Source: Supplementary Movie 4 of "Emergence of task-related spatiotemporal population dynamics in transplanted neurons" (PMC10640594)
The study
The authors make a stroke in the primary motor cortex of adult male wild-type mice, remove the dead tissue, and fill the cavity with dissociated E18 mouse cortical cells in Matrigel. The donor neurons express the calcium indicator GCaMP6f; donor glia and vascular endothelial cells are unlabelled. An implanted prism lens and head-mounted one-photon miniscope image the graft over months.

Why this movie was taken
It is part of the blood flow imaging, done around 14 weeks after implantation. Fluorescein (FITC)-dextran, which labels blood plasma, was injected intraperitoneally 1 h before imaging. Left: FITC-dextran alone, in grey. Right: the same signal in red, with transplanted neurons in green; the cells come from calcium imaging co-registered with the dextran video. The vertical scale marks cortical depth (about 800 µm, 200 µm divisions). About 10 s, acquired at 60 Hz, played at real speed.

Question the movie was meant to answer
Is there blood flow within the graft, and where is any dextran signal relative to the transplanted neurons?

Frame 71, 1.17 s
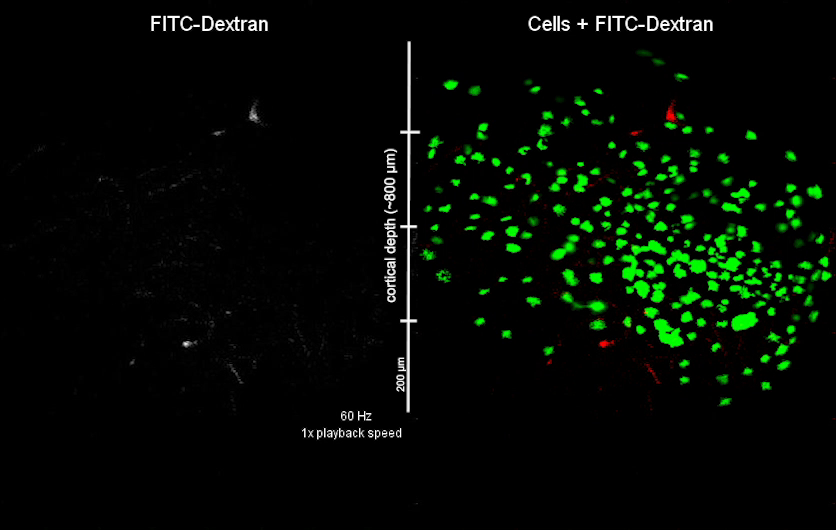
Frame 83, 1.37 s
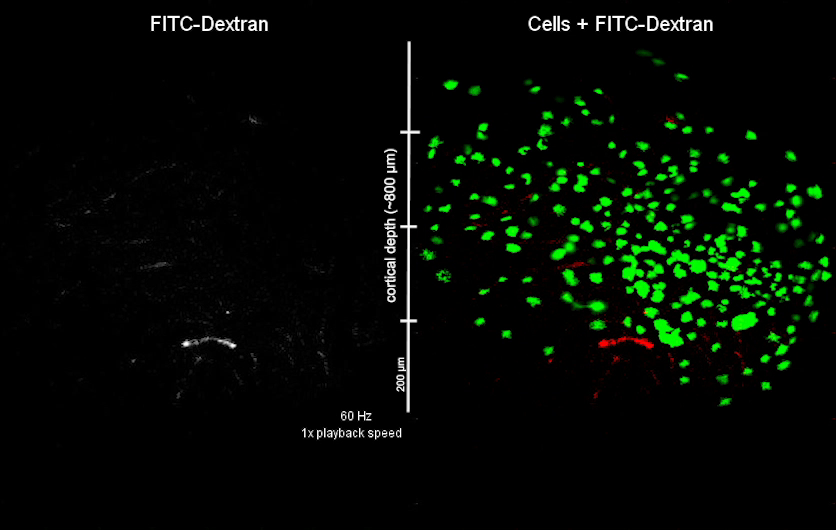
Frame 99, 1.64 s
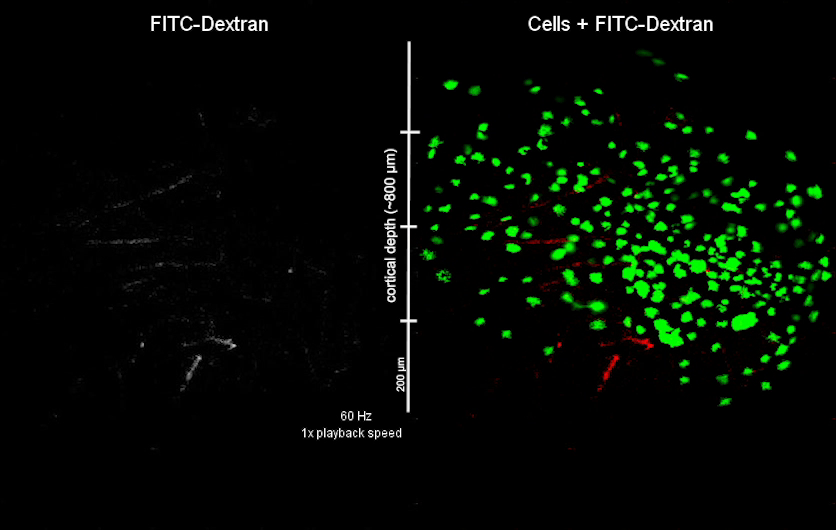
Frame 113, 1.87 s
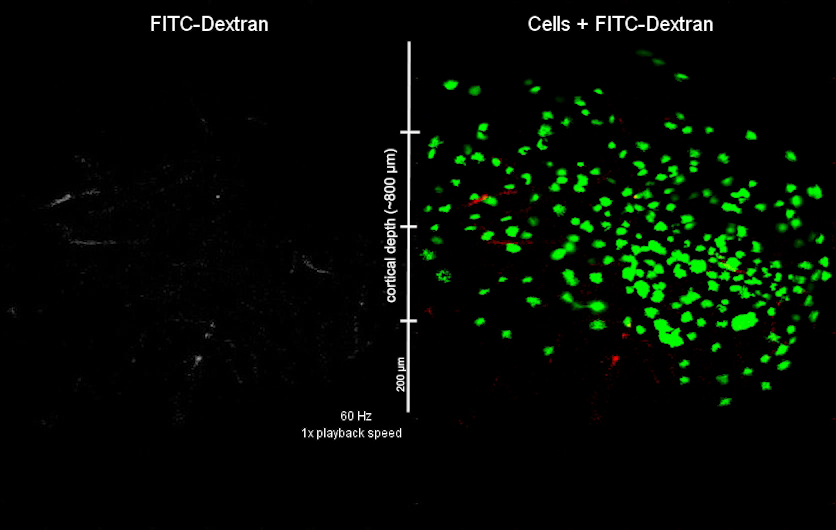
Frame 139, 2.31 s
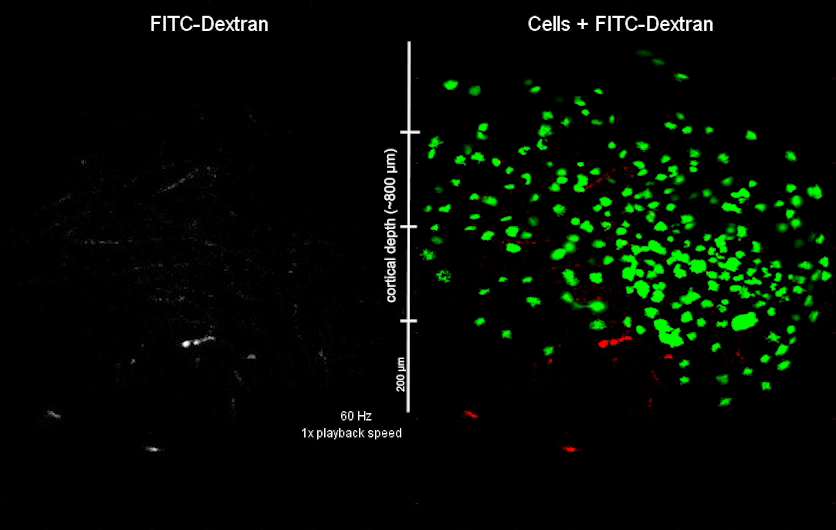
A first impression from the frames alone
Two neighbouring vessels with no visible join brighten in linked episodes, in changing order. Seen: the deeper vessel brightens within about half a second of each strong arc filling (after it near 1.6 s, before it near 2.1 and 3.8 s, after its onset near 9.2 s). In the arc's long quiet period it shows only one clear strong episode, near 6.9 s, and that one moves away from the arc. The notes show that the deeper vessel does not visibly feed the arc, which leaves the shared timing unexplained. Inference: both may branch from one out-of-plane parent vessel, with plasma-rich blood going first to one daughter and then to the other.

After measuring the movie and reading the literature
Two graft vessels brighten together, link unproven
In one ten-second film of a brain graft, all four bright fillings of one vessel fell within about a tenth of a second of a filling of its neighbour, in changing order, but four fillings are too few to tell a shared blood supply from chance or a general change in flow.

What would settle this finding, the same comparison over a long recording and a view of the hidden vessels, could not be done here. There is one movie, one mouse and four arc episodes.

Within that limit the episodes are real. Bright stretches, presumably plasma-rich blood, travel along the arc left to right in 4 of 4 cases. In 4 of 4 the hooked vessel just deeper is bright at the same moment or within 0.12 s, starting later twice and earlier twice. The reader saw the timing correctly.

Whether the vessels are linked I cannot tell. Against a link, the half-second coincidence the reader relied on arises by chance with p 0.10-0.30, and 45 of 154 distant patches match the arc as well as the hook does. Asking the question from the hook's side gives p 0.055-0.44. Both vessels also follow the brightness of the whole field. For a link, the average gap between episodes is short, with p from 0.007 to 0.16 depending on how episodes are defined, though I chose that measure after seeing the data. Their slow rise and fall agrees even when any one cluster is dropped and, more weakly, when the field is removed (r 0.64, p 0.033). The arc's left end also glows faintly around the hook's first episode. The same-vessel controls worked over short distances but missed a longer run, so a true link could be overlooked.

The 6.9 s episode was described as unusual because it moved away from the arc. That motion lies in the deeper limb, which runs away from the arc in 6 of 9 windows where direction is resolved or nearly all of the measurable ones; two are unresolved and one borderline. Beside arc episodes only 1 of 4 is resolved, so a different direction there is not excluded. The upper limb runs toward the arc in 7 of 9 windows, with one opposite. The hook is therefore probably more than one channel. A feeding point at mid-length is possible, but one episode lights first at the deep end.

Fig. 6 of the paper, which appears to show this field, draws the two vessels without a join. The text and supplements read do not discuss their timing. Time-varying sharing of red cells at branch points is known (PMC6750893). I give a shared, fluctuating parent 0.25, and chance or field-wide flow change 0.65.

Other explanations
1. Shared out-of-plane parent, with plasma-rich blood divided unevenly between daughters over time (about 0.25). For: 4 of 4 arc episodes close to a hook episode; slow match after field removal r 0.64, p 0.033; weak arc signal around the hook's first episode. Against: no visible join in movie or Fig. 6; half-second tests fail; strict one-then-other switching is contradicted by 25 overlapping frames against 12 expected. A fluctuating split is not excluded.
2. Field-wide slow modulation, physiological or from display filtering (about 0.25, counted within the main account). For: correlation with the field 0.75 and 0.64, and a distant tile sharing the envelope. Against: partial r 0.64 remains, top 1.9% of distant pairs.
3. Optical spill from one vessel into the other (about 0.05). Against: separate travelling fronts, and the hook fills before the arc in 2 of 4. The weak bulb signal at frames 42-61 could be spill from the hook, though it outlasts the hook episode.
4. One vessel in series (about 0.05). Against: order reverses while arc direction is constant in 4 of 4.

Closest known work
Nearest: PMC6750893 (opened), mouse cortex in vivo plus simulation: flow fluctuates in time, and in a simulated divergent bifurcation the two outflows are negatively correlated because red cells alternate between branches. Same: time-varying red-cell sharing, the proposed mechanism. Left as new if the link were real: its display as close-timed filling of two vessels with no visible join in a neural graft; that link is unproven here.
PMC11480766 (opened): microfluidic bifurcation; states that red cells distribute non-uniformly and time-dependently at divergent bifurcations. Differs: in vitro, low hematocrit.
PMC10495839 (opened): brief capillary stalls in mouse cortex by Bessel two-photon, with predicted upstream and downstream effects. Differs: stalls, and no pair timing in the passages read.
Not opened, seen only as search openings: PMC7571285, PMC6941945, PMC10385109.

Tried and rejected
The first circular-shift test had a p floor of 0.10 even for same-vessel controls; replaced. My first draft said the deeper limb runs away from the arc in 9 of 9 windows and the upper limb toward it in 8 of 9; the bootstrap gives 6 of 9 and 7 of 9, so that was narrowed. Longer-baseline lags within the hook were mixed in sign, upper-to-middle lags were also mixed, and in frames 222-226 the deep end lights first; the earlier claim that plasma enters at mid-length is withdrawn to a possibility. I also wrote that the envelope match rests on about three clusters; it survives dropping each one, so that objection is dropped. Kymograph tensor signs were ambiguous and unused. Depth ticks could not be read automatically, so no micrometre speeds are given. Field-wide brightening at the first and last frames was trimmed from correlations and tile tests.

